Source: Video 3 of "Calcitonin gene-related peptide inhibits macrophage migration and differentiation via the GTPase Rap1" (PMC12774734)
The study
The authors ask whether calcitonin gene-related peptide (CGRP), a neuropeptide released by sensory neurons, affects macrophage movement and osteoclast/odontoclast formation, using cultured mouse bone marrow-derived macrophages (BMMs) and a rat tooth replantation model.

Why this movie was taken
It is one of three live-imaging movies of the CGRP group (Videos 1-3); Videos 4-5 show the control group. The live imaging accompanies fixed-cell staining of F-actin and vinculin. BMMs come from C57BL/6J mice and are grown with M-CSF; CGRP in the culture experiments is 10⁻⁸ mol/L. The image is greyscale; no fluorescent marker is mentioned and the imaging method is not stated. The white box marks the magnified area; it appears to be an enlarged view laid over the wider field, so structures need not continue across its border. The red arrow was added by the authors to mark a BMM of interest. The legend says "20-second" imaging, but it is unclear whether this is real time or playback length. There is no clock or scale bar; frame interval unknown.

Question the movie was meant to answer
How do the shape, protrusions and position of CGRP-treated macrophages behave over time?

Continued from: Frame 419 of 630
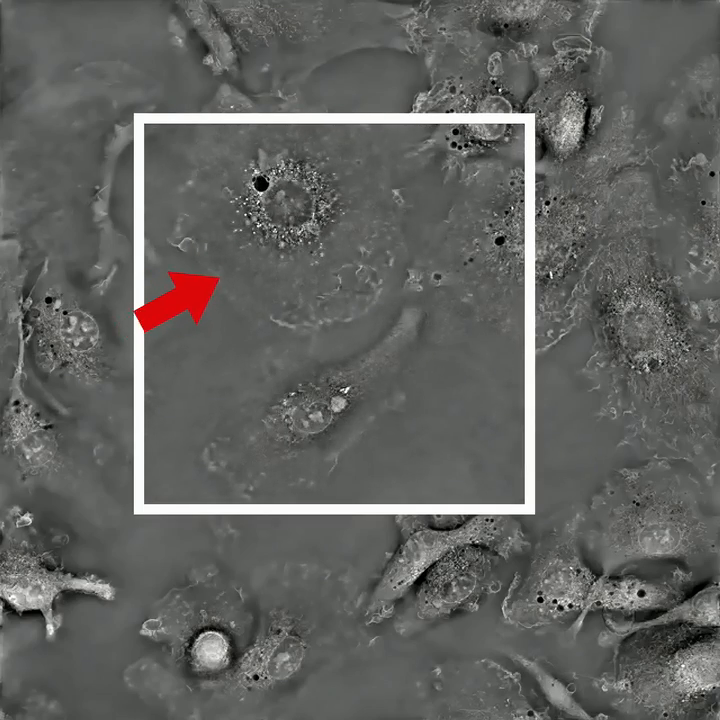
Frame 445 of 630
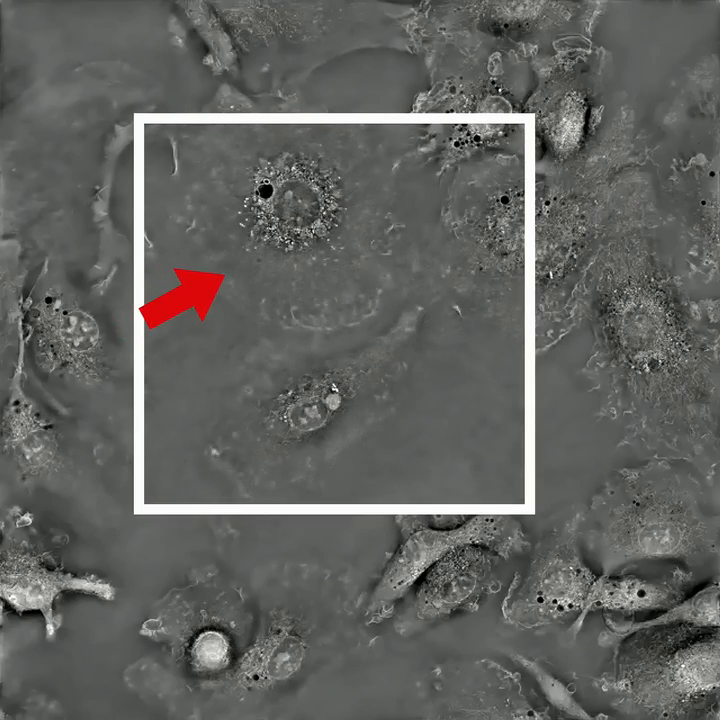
The flat macrophage settles into a more evenly spread shape rather than travelling. Its granules close into a rounder, more compact collar around a nucleus that shifts only slightly, consistent with dynein gathering organelles centrally while no single front dominates. The sheet's margin facing the neighbour stays nearly in place, but the patch of curled ridges inside it vanishes, leaving a shallow arc of short, spaced ridges. Such turnover suits dorsal ruffles, though continued flattening of folds would look similar. On the opposite side a curled ruffle disappears and slender ridges stand farther out, probably because that lamella has spread.

The large vacuole persists with small vesicles against it, as it has since it reached the nucleus. That long association suggests a stable cluster of compartments rather than a fusion or budding event caught here.

The lower neighbour keeps its arm, nucleus and tip almost in place, while faint mottled membrane shows along its rear and the flank facing the flat cell, so it is probably spreading there too. The vacuole-bearing patch beside its tip is gone, so the macrophage on the other side probably withdrew that extension, leaving no sign of lasting contact. One jump followed by a held image carries all this.

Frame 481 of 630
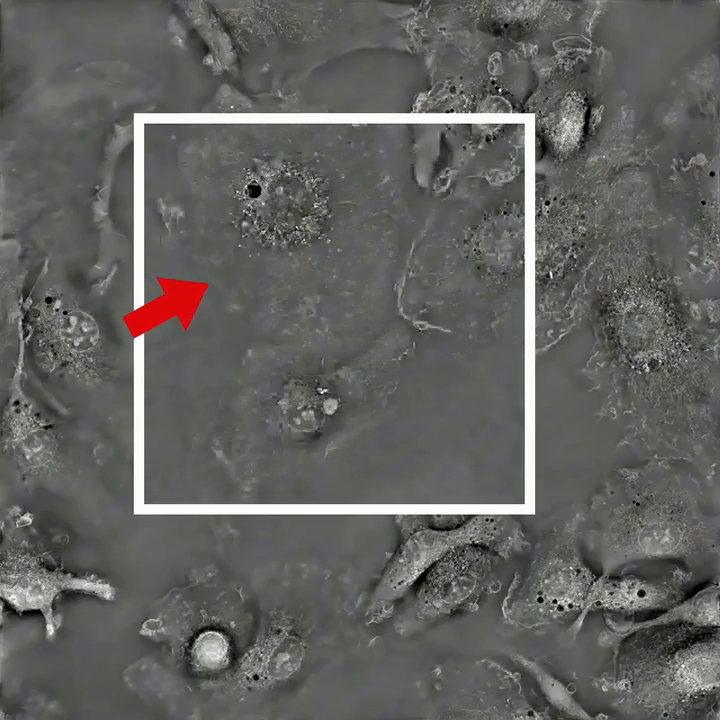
The macrophage on the far side of the flat cell now makes the strongest advance. It first sends a pointed, ruffle-edged lamella back toward the lower neighbour's arm tip. A long curved ridge with an angular corner then appears there, as its nucleus and granules come farther into view. This is probably lamellar spreading followed by tension between adhesions. Its earlier withdrawal was therefore temporary. The corner lies right beside the arm tip, so touching or overlap is possible, but fusion is not shown.

The flat macrophage's nucleus and vacuole shift only slightly. Its shallow arc breaks into scattered curled ridges nearer the neighbour, which then rearrange into a fainter patch. This turnover favours actin-driven dorsal ruffles over stable folds. The vacuole keeps its small satellite vesicles.

The lower neighbour keeps its nucleus and arm nearly in place, yet it is losing its simple one-armed shape. Ruffles appear at the tip and then along the outer arm, and a broad, thin lamella with a ruffled edge now spreads behind the nucleus and up toward the flat cell. It is protruding on several sides without travelling.

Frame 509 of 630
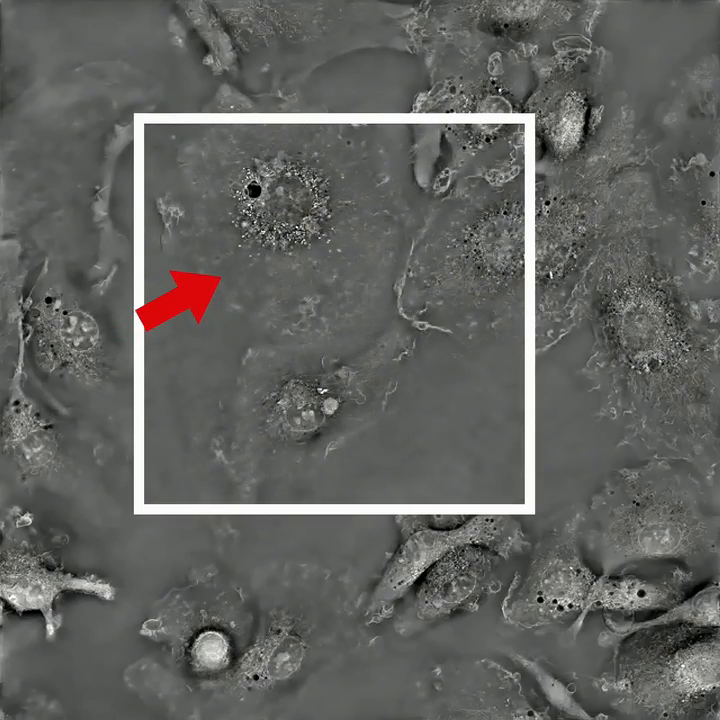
The macrophages do not visibly change here: the flat cell's nucleus, granule collar and large vacuole, the lower neighbour's arm and the far macrophage's curved ridge all keep their positions while only the authors' arrow moves. With even single granules still, this is most likely another held image, so it cannot show that CGRP has stabilised the ridge or the arm.

As the compression settles, the patch of curled ridges on the flat cell's side facing the neighbour shows more clearly, as do small ruffles along the outer part of the neighbour's arm. Both cells therefore still carry ruffled membrane where they face each other, without a clear sign that the membranes join.

The curved ridge borders the far macrophage's granule-rich body, which favours its being that cell's margin, probably held taut between adhesions. Its corner lies against the arm tip, but contact and overlap still cannot be separated.

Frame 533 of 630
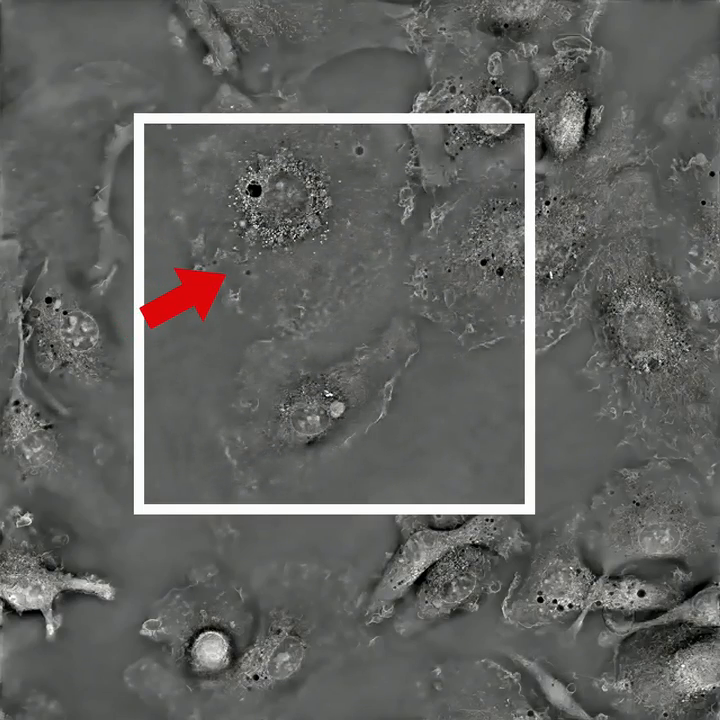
The far macrophage gives up its taut, angular border: the long curved ridge beside the arm tip is replaced by a flatter, broader margin with short, scattered ruffles. Probably the adhesions holding the corner let go or turned over, and actin growth resumed along many small sites. Several dark vacuoles now stand out among its granules, but its cell body has not advanced, so this is remodelling rather than travel.

The lower neighbour shifts its nucleus only slightly toward the arm, which keeps its direction. A long ruffle now lines the arm's outer flank, so protrusion is no longer concentrated at the tip as I proposed earlier.

The flat macrophage keeps its nucleus and large vacuole almost in place, while new ruffles and small dark vesicles appear near the arrow and older ridges on that side disappear. Macropinocytosis from ruffles could explain the vesicles, though uptake is not seen. One jump followed by a held image carries all this.

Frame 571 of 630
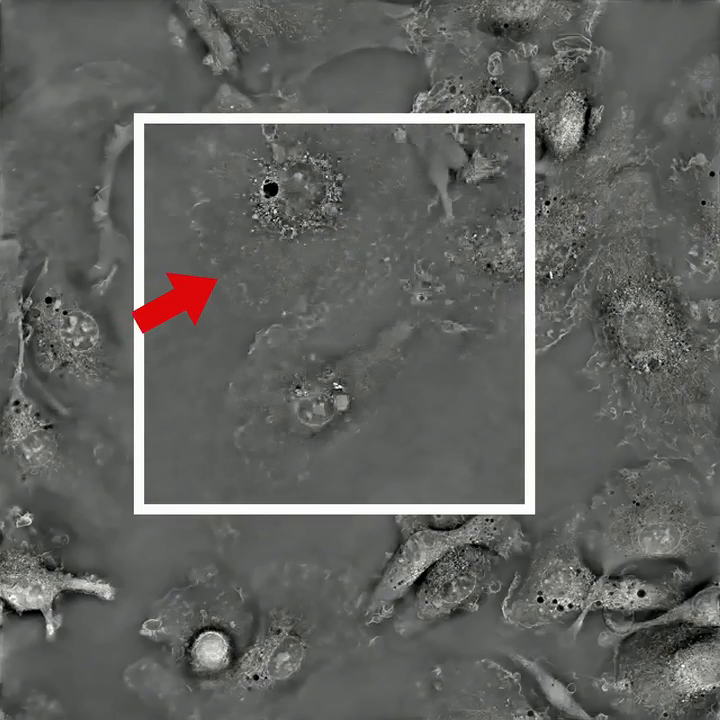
The flat macrophage resumes slow travel: its nucleus, granule ring and large vacuole shift the same way in both jumps, away from the arrow, by less than half a nuclear diameter in total. On the side it leaves, the bold ruffles and small dark vesicles noted earlier disappear, so those vesicles did not persist there; fusion, inward transport or focus change could explain this.

Where this cell meets the lower neighbour, a curled ridge appears and then lengthens into a ruffled line. The line bends round toward the neighbour's rear lamella, so it probably marks that cell's own advancing edge, although the flat cell's margin lies close by. The lower neighbour loses the long ruffle along its arm, in two steps, while its nucleus barely shifts and fine granules still reach into the arm's base. Its protrusive activity has therefore probably moved from the arm to the lamella around its rear. Ruffles near the arm tip reorganise, but their owner is unclear.

The far macrophage's granule-rich body stays in place while its border ruffles change. Another cell's ruffled extension becomes a smooth point and then a narrow strand, as expected if contraction pulls membrane in around a remaining adhesion.

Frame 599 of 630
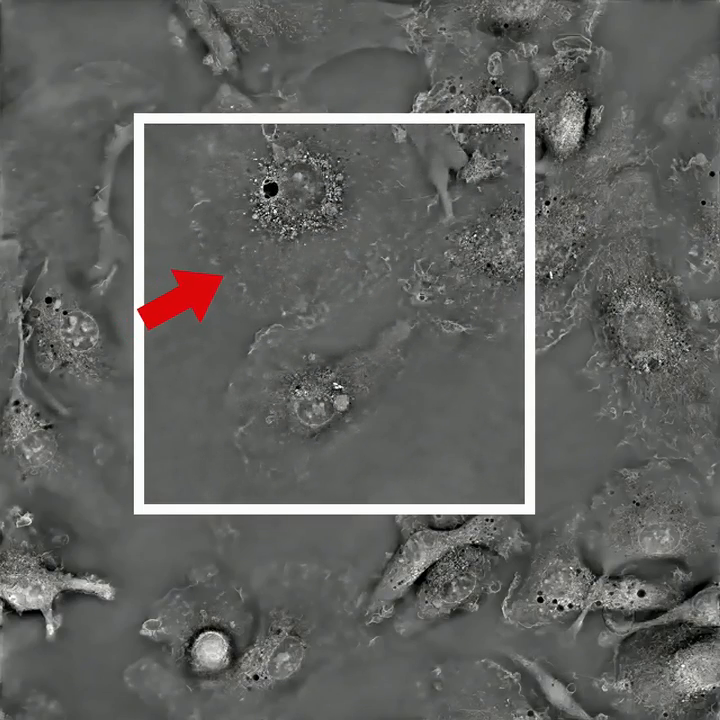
The macrophages do not visibly change over this interval: the flat cell's nucleus, granule ring and large vacuole, the lower neighbour's arm and the narrow strand from the other cell all keep their positions while only the authors' arrow shifts slightly. Since even the individual granules stay put, this is most likely another held image, so it cannot show that the flat cell's slow travel has stopped or that CGRP has stabilised these shapes.

As compression settles, the lower neighbour shows fine granules reaching from beside its nucleus into the base of the arm, so the arm still contains organelle-bearing cytoplasm rather than being an emptied remnant. Small curled ridges also persist in the flat cell's thin sheet near the arrow, so that side has not become wholly smooth. They probably reflect low-level ruffling or leftover membrane folds, which a still image cannot separate.

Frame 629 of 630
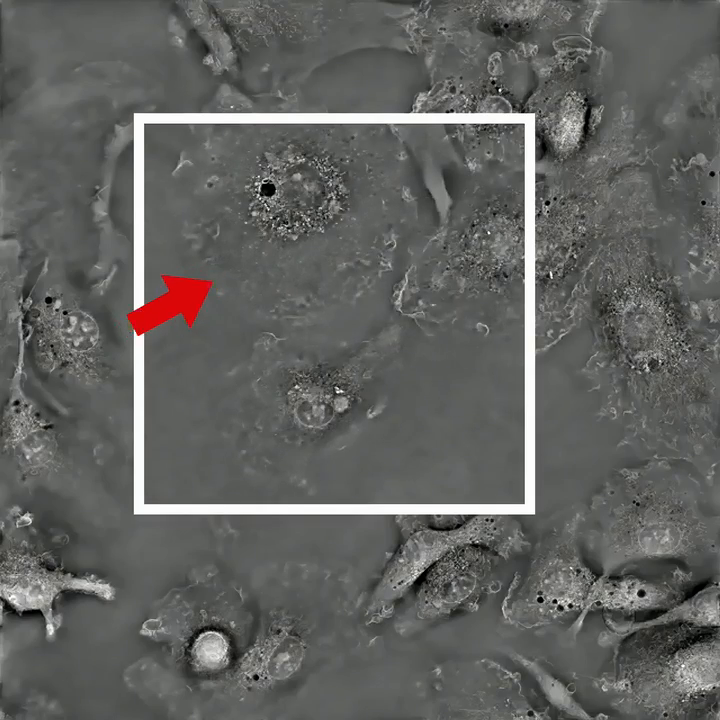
The far macrophage rebuilds an angular border beside the lower neighbour's arm tip. Its scattered ruffles give way to one long, bright ridge with a sharp corner, slightly farther toward the flat cell, while its granule-rich body barely moves. This resembles the corner it lost earlier, so the cell probably alternates between ruffling and tension on new adhesions rather than committing to an advance. Contact with the arm tip remains unproven.

The flat macrophage keeps its nucleus, granule ring and large vacuole almost in place, while small tufts and curled ridges appear in its thin sheet, as expected if local actin assembly keeps shifting. The ruffled line between it and the lower neighbour shortens to a curled ruffle, probably at the edge of the neighbour's rear lamella. The lower neighbour keeps its nucleus and arm in place, with a small ruffle on its other flank. The other cell's narrow strand broadens and smooths, so its narrowing was not a completed withdrawal.

One jump followed by a held image carries all this. The movie ends with the flat cell more than two nuclear diameters from its start, so its early advance was largely kept, while ruffling continues without much further travel. CGRP's contribution requires the controls.

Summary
M-CSF-grown macrophages crawl by coupling actin-driven protrusion, adhesion and myosin contraction; CGRP could tune these through CLR/RAMP1 and cAMP. No molecule is labelled here, so those mechanisms are inferred. Times are frame numbers only: the movie contains 21 distinct images, each held for about 30 frames, so the cells change in jumps.

The flat macrophage first keeps a long process (frames 57–119), then broadens it into a lamella and brings its nucleus in behind (151–291). By 331 the nucleus lies about two and a half nuclear diameters from its start. It steps back by under half a diameter by 393, becomes more evenly spread by 445, and then shifts only modestly, ending more than two diameters from its start while ruffles keep appearing and disappearing.

The lower neighbour is partly in view from frame 1 and can be followed by the round body beside its nucleus. It travels about as far as or farther than the flat cell, mostly between 241 and 359, as a broad lamella narrows into an arm. After that it nearly stops, and from about 445 it spreads a lamella around its rear. The far macrophage extends and withdraws repeatedly, forming an angular border at 481, losing it by 533 and rebuilding it by 629. I saw no demonstrable fusion.

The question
The movie answers the descriptive question partly. These CGRP-treated macrophages continually change shape and protrusions, while their bodies travel in bouts: two cells each cover more than two nuclear diameters, then stay nearly in place. Protrusion often precedes body movement (151–241 for the flat cell; 241–331 for the lower neighbour), but many ruffles lead nowhere (445–629). Some structures last across several jumps, including the flat cell's early process and the neighbour's arm.

The movie cannot show that CGRP causes, increases or suppresses any of this. Few cells are live, the surrounding field is a frozen backdrop, and neither interval nor scale is known, so speeds and lifetimes cannot be measured. Held images (29, 119, 209, 359, 419, 509, 599) are not evidence of stability. The control movies also advance in held images, and their cells ruffle, extend long processes and change shape too. In both controls the authors' frame slides across the field with the marked cell, whereas in all three CGRP movies it stays fixed. That could mean the chosen control cells travelled farther, and in wounds CGRP is reported to inhibit macrophage migration toward chemokines [PMC13256775], but five hand-picked examples cannot establish an effect. Quantified tracks of many cells are needed.

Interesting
The flat macrophage probably carries one large vacuole from its front to its nucleus. A ring-like body with a large dark compartment and smaller ones appears in the new lamella at 181, lies nearer the nucleus by 211, and a dark vacuole of similar size with small satellites sits beside the nucleus from 241 to the end. A macropinosome or phagosome would fit; a lipid droplet fits the ringed, multi-part form less well. I am fairly confident it is one object, not of its identity. Dextran uptake, LysoTracker and a neutral-lipid dye would separate these.

The lower neighbour carries a round body and a bright inclusion beside its nucleus from the first frame to the last. These could be engulfed remains of a dead cell. They clearly travel with the cell, but I cannot show that they are internal. Labelled apoptotic cells, a pH-sensitive dye and confocal sections would test this.

The flat macrophage's granules form a cluster about 1.4 times as long as wide during directed movement (181–211) and a nearly round collar, about 1.1, after it steps back (419–445). Organelle layout may therefore follow polarity through microtubules and dynein. This is one cell, so confidence is low to moderate. Imaging LAMP1, tubulin and F-actin together, with dynein inhibition, would show whether granules lead, follow or merely accompany the polarity change.

